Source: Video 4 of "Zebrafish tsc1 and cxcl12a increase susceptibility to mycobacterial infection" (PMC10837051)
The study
The authors lower miR-126 in zebrafish embryos by injecting an antagomiR (an antisense inhibitor) at the single-cell stage, infect embryos with Mycobacterium marinum, and test what the microRNA does in the immune response, including in macrophages.

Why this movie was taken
It belongs to a sterile tail fin wounding assay, which tests macrophage behaviour after injury without infection. This is a miR-126 knockdown embryo; a companion movie shows a control embryo. Macrophages are labelled by the transgene Tg(mfap4:turquoise) and shown in magenta; no other marker is described. It is a single panel, with the tail wound at the right edge of the field of view. The printed clock gives hours:minutes post wounding (hpw), from 00:00 to 22:36. Scale bar 100 µm. The embryo's age and the frame interval for this assay are not stated.

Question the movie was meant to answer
Where are macrophages in a miR-126 knockdown embryo over time after a sterile tail wound, and how does this compare with a control embryo?

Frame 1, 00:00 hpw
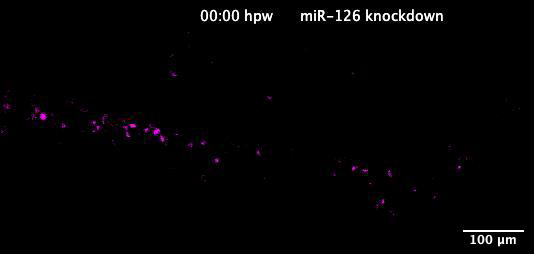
The tail of this zebrafish embryo has just been cut, and its macrophages are mostly still where they were before the injury. The mfap4 reporter marks these innate immune cells, and the densest group forms a band in the part of the tail farther from the cut. This is probably the caudal haematopoietic tissue, the ventral niche around the tail vessels where blood and immune cells gather, though no vessel marker confirms it. A sparser chain of macrophages continues toward the tail tip, and only a few dim cells lie near the wound, probably residents of the fin and skin.

In other zebrafish wounds, damaged cells release ATP and hydrogen peroxide within minutes, and chemokines follow. Neutrophils, unlabelled here, usually arrive first; macrophages crawl in through the tissue over hours, clear debris and support regrowth.

This cut is sterile, so it tests the macrophage response to damage without mycobacteria. The antagomiR has lowered miR-126, a microRNA best known from endothelium, which in other systems represses targets including the chemokine CXCL12. Its loss could therefore alter recruitment signals or the macrophages themselves. This frame gives the baseline: few cells at the wound and a reserve farther up the tail. Any effect of the knockdown must be judged against the control embryo.

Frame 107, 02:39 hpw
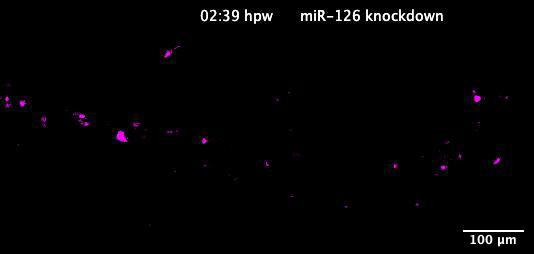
The first macrophages are gathering at the cut, and most seem to be local cells rather than recruits from the proximal band. One settles near the wound within the first hour and then holds its position, becoming rounder and brighter. It could have crawled in, or be one of the dim resident cells rounding up, perhaps while taking up debris. The loose group in the distal tail shifts toward the cut by roughly 70 µm, nearly all of it within the first half hour, and then hovers just short of the wound; an elongated cell now lies close to the edge. This suggests a fast early response to damage signals, though individual cells cannot be matched with certainty. In other larvae, macrophages from peripheral tissue also reach a cut fin before those of the caudal haematopoietic tissue (PMC6413720).

The proximal band keeps as much labelled signal as at the start, but in fewer, larger bodies: its cells rearrange, and one large bright body could be several macrophages touching or one swollen cell. Few cells occupy the stretch between band and tail tip, so the reserve has not yet visibly emptied toward the wound. Without the control, this modest early response cannot be attributed to low miR-126.

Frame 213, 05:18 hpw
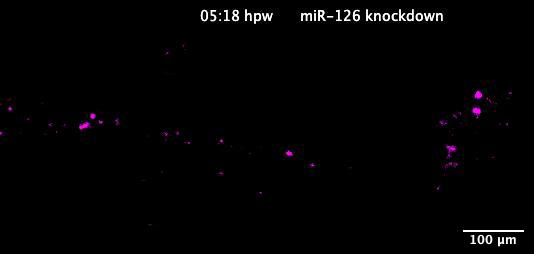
Macrophages now hold the wound as a lasting group, while the proximal band empties. Within half an hour the scattered distal cells had drawn into an oblique row running from the round, bright macrophage toward the ventral side. This row persists while its members shift and change shape, so they are probably patrolling or taking up debris rather than fixed. A second bright, round cell now sits beside the first; it could be a new arrival or a row member filling with debris. The elongated cell has left its place near the edge, perhaps to join the row.

Recruitment from farther up the tail now looks likely but slow: a ventral macrophage pauses near 04:00, then covers about 120 µm at roughly 2 µm/min and probably reaches the ventral end of the row by 05:06, though it dims on the way. Most cells between band and wound show no comparable advance.

The band loses about half its labelled signal between about 03:15 and 04:30. Some of these macrophages may be setting off toward the wound, but the wound gains too little in that time to account for all of them, so others probably moved out of focus or up the tail. The earlier large body gives way to two smaller cells, favouring touching macrophages over one swollen cell.

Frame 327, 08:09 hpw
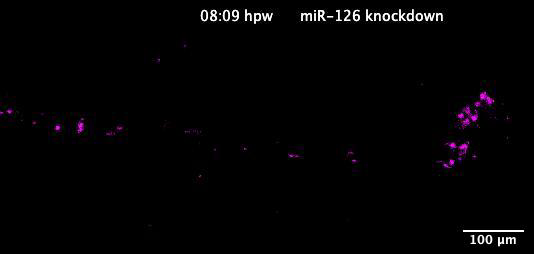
The wound group is still building: macrophages fill in the oblique row until it forms two denser clusters, separated by a small gap that reopens as cells shift. The labelled area at the wound nearly doubles over the interval, gradually rather than in a wave, but each irregular cell can appear as several spots, so some of the gain may be spreading or brightening. From about 06:15 single dim macrophages also appear well distal to the row, across a patch of unlabelled tissue, so the row does not mark the outermost place they can reach.

The first round macrophage keeps its place for over two hours, then is part of a two-lobed body, probably with a neighbour pressed against it. The second loses its compact shape or moves off within half an hour, so its roundness was a passing state, which weakens the idea that it was swollen with debris.

One recruit can now be followed into the group. A macrophage about 110 µm short of the row at 07:00 advances to its ventral end by 07:21, at roughly 5 µm/min, and by 07:30 is no longer separate from the ventral cluster. Other mid-tail macrophages come and go without clear progress, and the proximal band persists. Visible recruitment is a trickle, with cells retained after arrival, perhaps by local chemokines. Whether low miR-126 changes this still requires the control.

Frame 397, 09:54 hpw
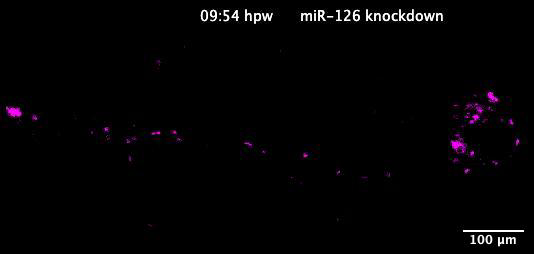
Macrophages now hold positions distal to the oblique row, where earlier they appeared only dimly, so the wound group partly encircles an unlabelled patch of tissue some 50 µm across. An elongated cell has settled on the far side by 08:27 and holds its place, while smaller cells come and go along the arc. Their narrow shapes, aligned with its curve, suggest crawling along a boundary, perhaps the rim of regrowing fin fold or tissue bulging from the cut; without a tissue image neither can be confirmed.

The old clusters remain but remodel: the dorsal one packs together by 09:36, then breaks into smaller pieces, while the ventral one condenses. The labelled area at the wound ends close to where it began, so this looks like redistribution rather than a surge. A macrophage about 50 µm proximal closes on the row by 09:00 and is then no longer separate, supporting trickle recruitment. The bright proximal body appears only at the end and could be touching cells. Macrophages show no sign of leaving the wound en masse.

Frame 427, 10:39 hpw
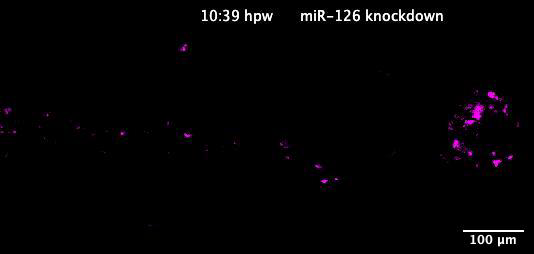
Macrophages at the wound are rearranging around the unlabelled patch rather than clearly increasing in number. The dorsal cluster, in pieces at 09:54, draws together by 10:18 and stays denser, while the ventral cluster shrinks to a compact body with smaller neighbours. A macrophage appears on the distal ventral rim by 10:18 and stays; by 10:39 a larger, angular bright cell with a smaller companion lies there. Cells could have crawled along the rim from the ventral cluster, but no single cell can be followed across. The far-side elongated cell fades from about 10:24, so that position is not permanent. One bright dorsal macrophage hardly moves, so mobile and settled cells coexist, probably balancing search with debris uptake.

Farther up the tail, several macrophages gather roughly 150 µm from the wound around 10:09–10:18, then fade without visibly reaching it, so not every approach ends in recruitment. The bright proximal body separates into two by 10:09 and then disperses, favouring touching cells.

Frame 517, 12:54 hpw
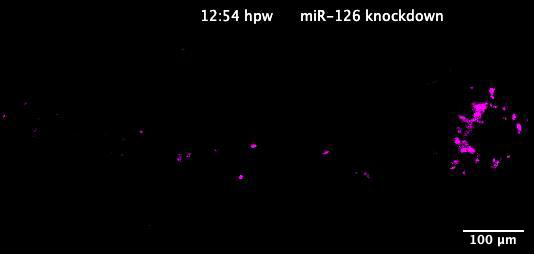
Macrophage signal at the wound is rising quickly: its labelled area grows by about half in this interval, after little change over the previous two hours. The dorsal cluster enlarges most, and the ventral side and distal rim also gain. Over the same time the proximal band loses about half of its remaining signal. This would fit late arrivals from the reserve; in other larvae, macrophages of the caudal haematopoietic tissue reach a cut fin at about 14 hours on average (PMC6413720). Spreading and brightening of cells already there could add to it.

Few arrivals can be followed. A macrophage roughly 70 µm proximal to the wound at 11:00 advances about 20 µm by 11:18, then dims short of the group. Another crawls about 100 µm between 11:48 and 12:24, at roughly 3 µm/min, and is last clear some 45 µm short. Both probably joined, since each was heading for the ventral cluster, but neither contact is seen, so most of the gain has no visible source.

The dorsal and ventral clusters nearly join at 11:24, separate, and link again by 12:54. Macrophages reoccupy the distal rim from about 12:00, while the distal ventral cell loses and regains its compact form, so that rim is repeatedly visited rather than steadily held. One dorsal macrophage stays in place throughout. The encircled patch remains almost free of macrophages, so these cells still favour its border.

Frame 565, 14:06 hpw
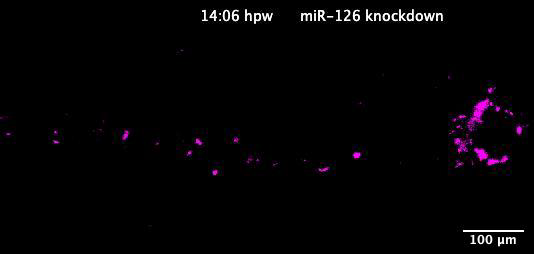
Macrophages at the wound are shifting along the border of the unlabelled patch, most strongly on its ventral side. The ventral cluster thins into dim fragments while small cells on the distal ventral rim draw together into one compact mass by 13:30. That mass then loosens, and by 14:06 bright cells form a curved chain along the rim. This timing supports the earlier idea that ventral macrophages crawl distally along the border, although new arrivals or cells changing depth could contribute. The labelled area at the wound still rises by about a tenth in the first half hour, then levels off.

The dorsal cluster stays in place and lengthens along the border, and the far-side macrophage holds its position throughout, so parts of the distal rim are held for over an hour rather than only visited. The patch stays nearly empty, perhaps because a tissue boundary or local chemokines guide the cells.

Farther up the tail, a macrophage probably crawls away from the wound. It stands about 90 µm short of the ventral cluster at 13:12, slips up the tail at nearly 2 µm/min, dimming and breaking up as it moves, and stops as a compact bright cell about 160 µm away by 13:54. A second dim signal left behind near its path keeps some doubt about identity. A cell that comes this close and then retreats suggests that the wound's guidance is weak or easily overridden here.

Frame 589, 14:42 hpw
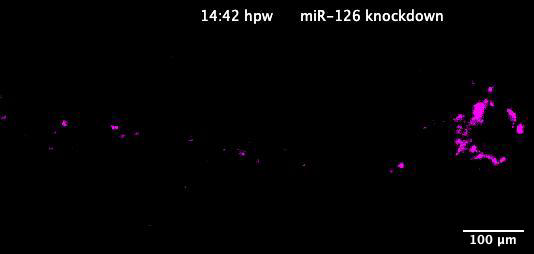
A macrophage is now travelling toward the wound along the ventral tail, and it is probably the same cell that had just crawled away. Parked about 160 µm away, it sets off after 14:12, advances roughly 70 µm by 14:36 at about 3 µm/min, then pauses some 90 µm short of the row. It is dim and ragged while moving and compact when stopped, as expected of a cell that extends protrusions to crawl and retracts them to pause. Its move explains how a cell can "fade" without leaving. Its reversal, together with another macrophage behind it that appears to drift about 30 µm away from the wound, suggests that guidance at this range is weak.

At the wound, a second macrophage consolidates beside the far-side cell by 14:24 and stays, probably formed from the small dorsal-rim pieces drawing together or moving distally. This far side gains most as the labelled area of the whole group rises by about a tenth. The ventral mass stretches into a chain linking the row to the distal rim, further supporting crawling along this border. The dorsal cluster holds its place, and the patch remains nearly empty.

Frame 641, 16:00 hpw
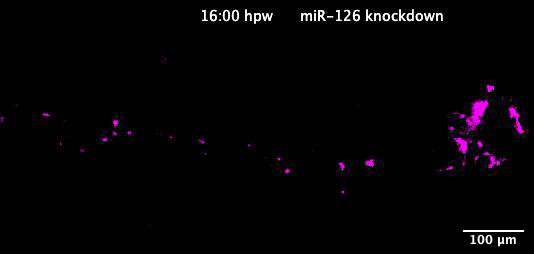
A macrophage now very probably completes the journey from mid-tail to the wound, the longest approach followed into contact with the group so far. The cell that paused about 90 µm short of the row stays near there until 15:21, dimming midway. It then covers roughly 70 µm by 15:48, at 2–3 µm/min, and reaches the ventral edge of the wound group, where it lies stretched out at 16:00. A small cell near that edge at 15:06 leaves some doubt about identity. Two more bright macrophages stand about 150–200 µm away at 16:00, on the same ventral path, so the trickle may continue.

At the wound, the dorsal cluster broadens toward the row as scattered neighbours fade, probably by drawing together. The two far-side macrophages merge into one long strip by 15:21, likely cells touching along the rim. The ventral chain condenses, then breaks up, so the link it made between row and distal rim was temporary. The labelled area of the group reaches a level near 15:15 and then stops rising, so arrivals no longer clearly outweigh losses. The patch stays mostly empty.

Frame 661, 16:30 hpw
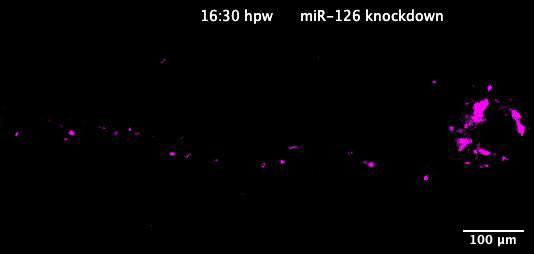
The macrophage that had just reached the ventral edge of the wound group apparently fails to settle there, so arrival does not guarantee retention. It lies stretched out until about 16:06, then the signal slips back up the tail, breaks up dimly at 16:24 and reappears as a compact spot at 16:30, roughly 30 µm farther from the wound. Part of the signal could instead have joined the group, with the compact spot a different cell. If it is one cell, it probably turned back to search locally because guidance cues are weak at this edge.

The two bright mid-tail macrophages supply no new arrivals: one holds its position and the other dims without advancing.

At the wound, the far-side strip separates into two bodies at 16:12–16:15 and rejoins by 16:18, supporting two touching cells. Ventral macrophages briefly form a stepping line along the border, gather in its middle, then thin out. The dorsal cluster stays anchored and the patch remains nearly empty.

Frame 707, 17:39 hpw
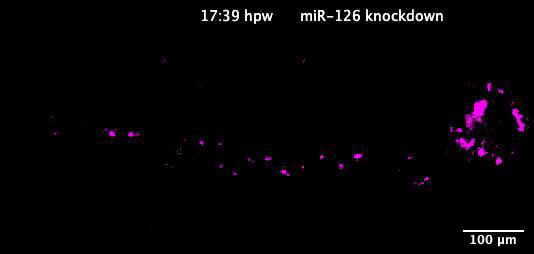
Ventral macrophages regroup on the wound border, and one or more probably crawl along it, so redistribution again outweighs recruitment. The thinned ventral cells gather into a bright mass by 16:42, from which a second body emerges about 25 µm distally by 16:54, near 2 µm/min. The pair stretches into one strip by 17:18, then parts into two compact cells by 17:39. The distal one stays near the same spot, so it has probably stopped to adhere or clear debris. Changes in depth could add to the brightening.

The macrophage that seemed to turn back still does not join the group: what is probably the same cell shuttles over 20–30 µm, roughly 50 µm short of the row. This supports local search under weak guidance. A bright mid-tail macrophage also waits some 160 µm away. More cells now dot the mid-tail, possibly a slow distal drift, but none visibly arrives.

The far-side strip splits and rejoins, while the dorsal cluster stays anchored and the patch nearly empty.

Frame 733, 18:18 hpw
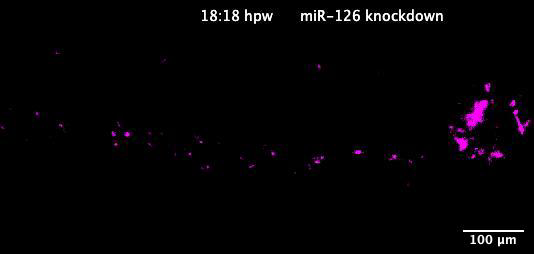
Most macrophages stay committed to the wound and keep changing shape around its border, but one probably slips away. By 17:51 a bright cell lies just ventral to the group's proximal side; it then edges up the tail as a dimmer body and is about 40 µm farther from the cut by 18:06. A signal coming to the edge and fading there could look similar, but the steady steps favour crawling. In other zebrafish wounds macrophages do leave by reverse migration (PMC7604347), so this may be a first small sign of dispersal, or only a wider search.

The shuttling macrophage also drifts up the tail: it dims from 17:51 but is still there, about 20 µm farther out by 18:06. The two signals come close together about 70 µm short of the row at 18:09–18:12, and by 18:18 the brightest cell stands about 100 µm away. Which of the two moved on cannot be told, but both moved away, not in.

On the ventral side, the spread cells nearest the row draw into one compact mass by 18:00. At the same time the rounded distal cell loses its compact form, and small pieces string out along the border before an elongated body re-forms nearby by 18:12. Its stop was probably a pause between bouts of crawling or probing, though a neighbour could have replaced it. The far-side strip thins from 18:00, with a separate small body at its dorsal end and, by 18:18, a side branch that is either an exploring protrusion or a touching cell. The dorsal cluster remains anchored and the patch nearly empty. The bright mid-tail cell remains parked.

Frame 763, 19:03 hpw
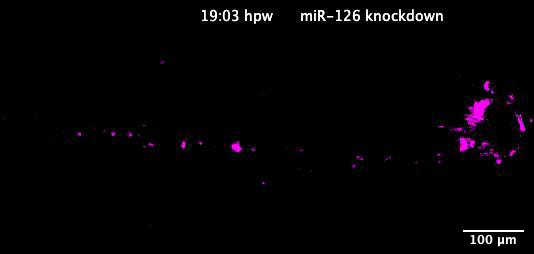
Ventral macrophages repeat their cycle of gathering and dispersing along the wound border. The elongated distal cell and its neighbours draw into a compact mass by 18:42 and hold it until 18:54, then break into a string of small pieces by 19:03. A cell farther along the distal rim brightens at the same time, so some probably crawled that way, though it was already dimly present from 18:33. The far-side strip loses its side branch by 18:42, as expected of a retracted protrusion or a neighbour moving off. The dorsal cluster stays anchored and the patch nearly empty.

Up the tail, the retreat continues. The macrophage about 100 µm short of the row at 18:18 crawls steadily away, covering nearly 50 µm by 18:51 at about 1.5 µm/min, and reaches the place where the long-parked cell had been. This is the clearest movement away from the wound so far, so cells near the group are free to leave its surroundings, though no mass departure follows. The long-parked macrophage itself loses its bright, compact form after 18:33 without a traceable arrival.

A small macrophage appears roughly 35–40 µm short of the row at 18:42 and lingers without visibly joining, again suggesting weak guidance near the edge. A large body appears about 370 µm from the wound only at 19:03, perhaps touching cells, while two macrophages farther up the tail hardly move. Recruitment remains sparse.

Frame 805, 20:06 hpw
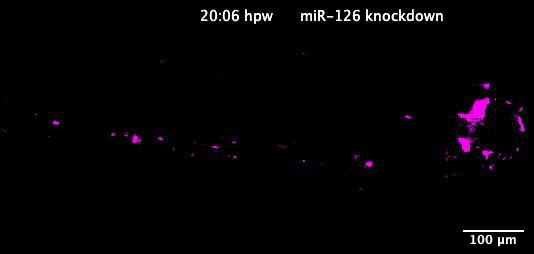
Macrophages at the wound keep redistributing along its border while the main clusters stay in place, so retention still outweighs new recruitment. The ventral string loosely gathers by 19:24, flattens into a line along the border by 19:36–19:45, then condenses into a compact body by 20:06. This is another round of the spreading and gathering seen earlier, probably through crawling and changing contacts. A distal-dorsal macrophage rounds up around 19:36–19:54 but loses that form by 20:06, so its stop was also temporary. The dorsal cluster stays anchored, the far-side strip shortens and the patch remains nearly empty.

A macrophage appears on a more dorsal path by 19:36 but lingers about 85 µm short of the dorsal cluster, even slipping slightly back. Ventral signals just short of the row fade without clear arrival. One mid-tail macrophage probably advances about 20 µm between 19:24 and 19:54, then pauses about 155 µm away. The large proximal body is gone by 19:12; dispersal or movement up the tail could explain this.

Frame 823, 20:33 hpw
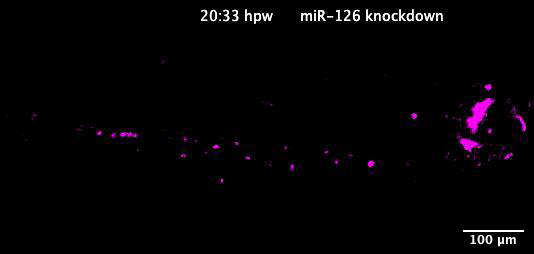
Ventral macrophages are again spreading along the wound border: the compact distal body breaks up by 20:15, and an irregular group re-forms farther along. By 20:33 a small cell lies roughly 35 µm distal to the original body. If it is the same cell, it crawled at under 2 µm/min. A bridge joins the dorsal and ventral clusters until 20:18, then parts as the dorsal cluster withdraws its proximal extension into a narrower body. This fits changing contacts and retracting protrusions. A small piece separates on the cluster's inner side by 20:33, possibly a macrophage entering the patch margin.

The macrophage on the dorsal path edges about 10 µm closer, then rounds up by 20:24 and stops well short of the wound. More mid-tail cells appear after 20:30, perhaps changing depth or shape, but none visibly arrives, and the ventral waiting cell hardly moves. A large body farther up the tail slips away from the wound and becomes a row of smaller bodies, favouring touching cells. Guidance toward the wound still looks weak there.

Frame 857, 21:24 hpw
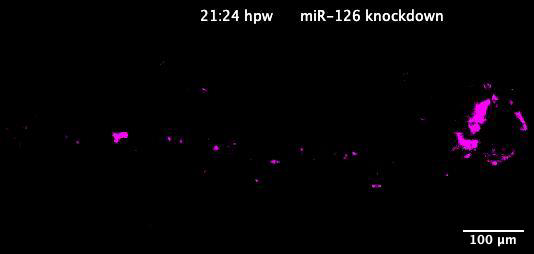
Macrophages farther up the tail still crawl, but this does not deliver cells to the wound. The long-waiting ventral macrophage finally moves: it loses its round form around 21:00, then after 21:06 travels mostly ventrally, about 35 µm by 21:24, and ends stretched and dim. It shows the cell was mobile but not steering to the cut, so guidance there is probably weak. The dorsal-path cell dims from 20:48 and is gone by 21:15 without a traceable arrival. Another ventral macrophage probably advances nearly 60 µm distally, mostly between 20:48 and 21:00, yet remains over 300 µm away.

At the wound, the dorsal cluster extends ragged lobes toward the ventral cluster at 21:00, then draws them in by 21:15. The small inner piece comes and goes beside it, so it more likely probed the margin than entered the patch. Ventral border macrophages gather briefly at 20:48, then string out along the curve.

The proximal row condenses into one body by 21:24, again suggesting touching cells.

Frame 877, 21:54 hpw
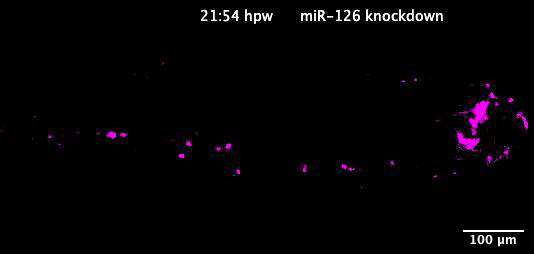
Macrophages at the wound stay in place while probing their surroundings, so retention still outweighs arrival nearly 22 hours after injury. The dorsal cluster pushes a short lobe toward the patch by about 21:42 and withdraws it by 21:54, when a thin process points up the tail instead; its ventral end also narrows. This fits protrusions testing the border, not entry into the patch. The ventral cluster keeps its crescent shape, while the cells strung along the ventral rim separate and regroup into a few bodies.

Just ventral to the row, probably one small macrophage slips about 20 µm up the tail by 21:42, and by 21:54 two cells lie there, roughly 50 µm or more short. None visibly joins, again suggesting weak guidance. The long-waiting ventral cell edges perhaps 20 µm back toward the wound, then fades. A pair appears only at 21:54 about 100 µm from the dorsal cluster, so its origin is unknown. Farther up, the condensed body separates again, supporting touching cells.

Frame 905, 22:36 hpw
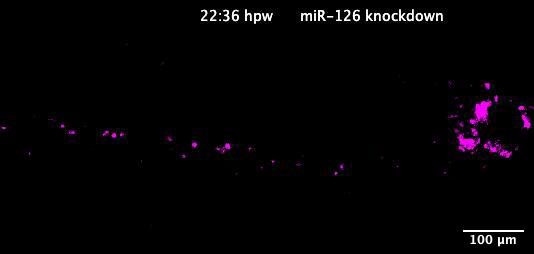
Macrophages still hold the wound at the end of the movie, but the proximal side of the group loosens. The dorsal cluster draws into a rounder body by 22:15 as its link to the ventral cluster breaks into small pieces. Other small bodies appear just up the tail from both clusters and persist in shifting positions, probably cells or protrusions coming off them; newly arrived cells are possible, but none can be traced in. On the ventral border, scattered cells condense by 22:15, then stretch by 22:36 into a chain reaching almost to the ventral cluster, another gather-and-spread cycle. The far-side strip stays and the patch remains nearly empty.

The dorsal-path pair fades by about 22:06, and the ventral cell waiting short of the row dims without joining. One mid-tail macrophage may have crawled distally, but it ends about 200 µm away.

Overall, this knockdown embryo gathers macrophages until about 15 hours and then keeps them: the labelled area at the wound ends within about a tenth of its highest level, with no mass departure by 22:36, although single cells near the group have turned back up the tail. Whether low miR-126 alters recruitment or retention requires the control.

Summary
After the tail was cut, macrophages gathered at the wound over about 15 hours and then mostly stayed. At 00:00 most lay in a band farther up the tail, probably the caudal haematopoietic tissue, with few near the cut. Loose distal-tail cells shifted toward the wound within half an hour while the band was still full, so the first responders were probably local. The band lost about half its signal between about 03:15 and 04:30. A lasting row formed by 05:18, became two clusters by 08:09, and by 09:54 extended partly around an unlabelled patch that stayed nearly empty.

After a lull, the labelled area at the wound rose by about half between 10:39 and 12:54, as the band shrank again, and levelled near 15:15. This would fit late recruits from the haematopoietic tissue, which in other larvae arrive after peripheral macrophages, at about 14 versus 10 hours (PMC6413720), though spreading and brightening add to it. Few arrivals can be followed. One reached the ventral cluster at 07:21–07:30; another, after 14:12, crawled about 150 µm at 2–3 µm/min and touched the group by 15:48, but apparently did not settle. Some macrophages retreated: one probably crawled about 70 µm up the tail at 13:12–13:54, another nearly 50 µm at 18:18–18:51. At the wound, the dorsal cluster stayed anchored while ventral macrophages repeatedly gathered and spread. Damage signals probably draw macrophages in and local cues or adhesion retain them, though no signal was imaged. The group persisted at 22:36, somewhat looser on its proximal side.

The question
The movie shows clearly where macrophages are in this knockdown embryo: mostly far from the cut at 00:00, a group around part of the wound border at 10:39, denser clusters at 16:00 and 20:06, and still there at 22:36, with scattered cells remaining up the tail. Touching, spreading and brightening cells prevent an exact count.

The companion control embryo looks different. Its wound signal reaches half its peak by about 6.5 hours, peaks at 12–13 hours and then falls by roughly 30%, with macrophages strung along the tail behind a compact cap at the cut edge. The knockdown reaches half its peak later (about 8.5 to 13 hours, depending on the intensity cut-off), levels at about 15 hours and ends within about 10% of a higher maximum. This is compatible with slower but larger or longer accumulation when miR-126 is low. It is one embryo of each kind, with different cuts, starting positions and possibly display settings, so it suggests a difference but cannot establish one or its cause.

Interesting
1. Macrophages border a patch they rarely enter, from 09:54 onward; the control shows no such ring. It could be dense regrowing tissue, a gap, or a bead of notochord cells, which squeezes out when a tail cut opens the notochord (PMC6167316). The exclusion is clear, its cause unknown. A deeper cut in this embryo would also complicate the comparison. Brightfield imaging with epithelial and notochord markers would identify the patch.

2. Anchored and mobile macrophages coexist: the dorsal cluster holds while ventral cells gather and spread. They may differ in adhesion, debris load or activation state. The behaviours are fairly certain, distinct subtypes only a guess. Photoconverting single cells, with a tnfa reporter and a debris label, would test this.

3. Mid-tail macrophages often stop or turn back 50–160 µm short of the wound, suggesting that guidance is weak at this range or that many cells ignore it. The two retreats are fairly well followed; other identities are uncertain and cells change depth. Reverse migration is known for macrophages at other zebrafish wounds (PMC7604347), so it need not reflect low miR-126. Faster volumetric tracking in several control and knockdown embryos, with and without Cxcr4 inhibition, would measure directional bias and test whether CXCL12 signalling contributes.

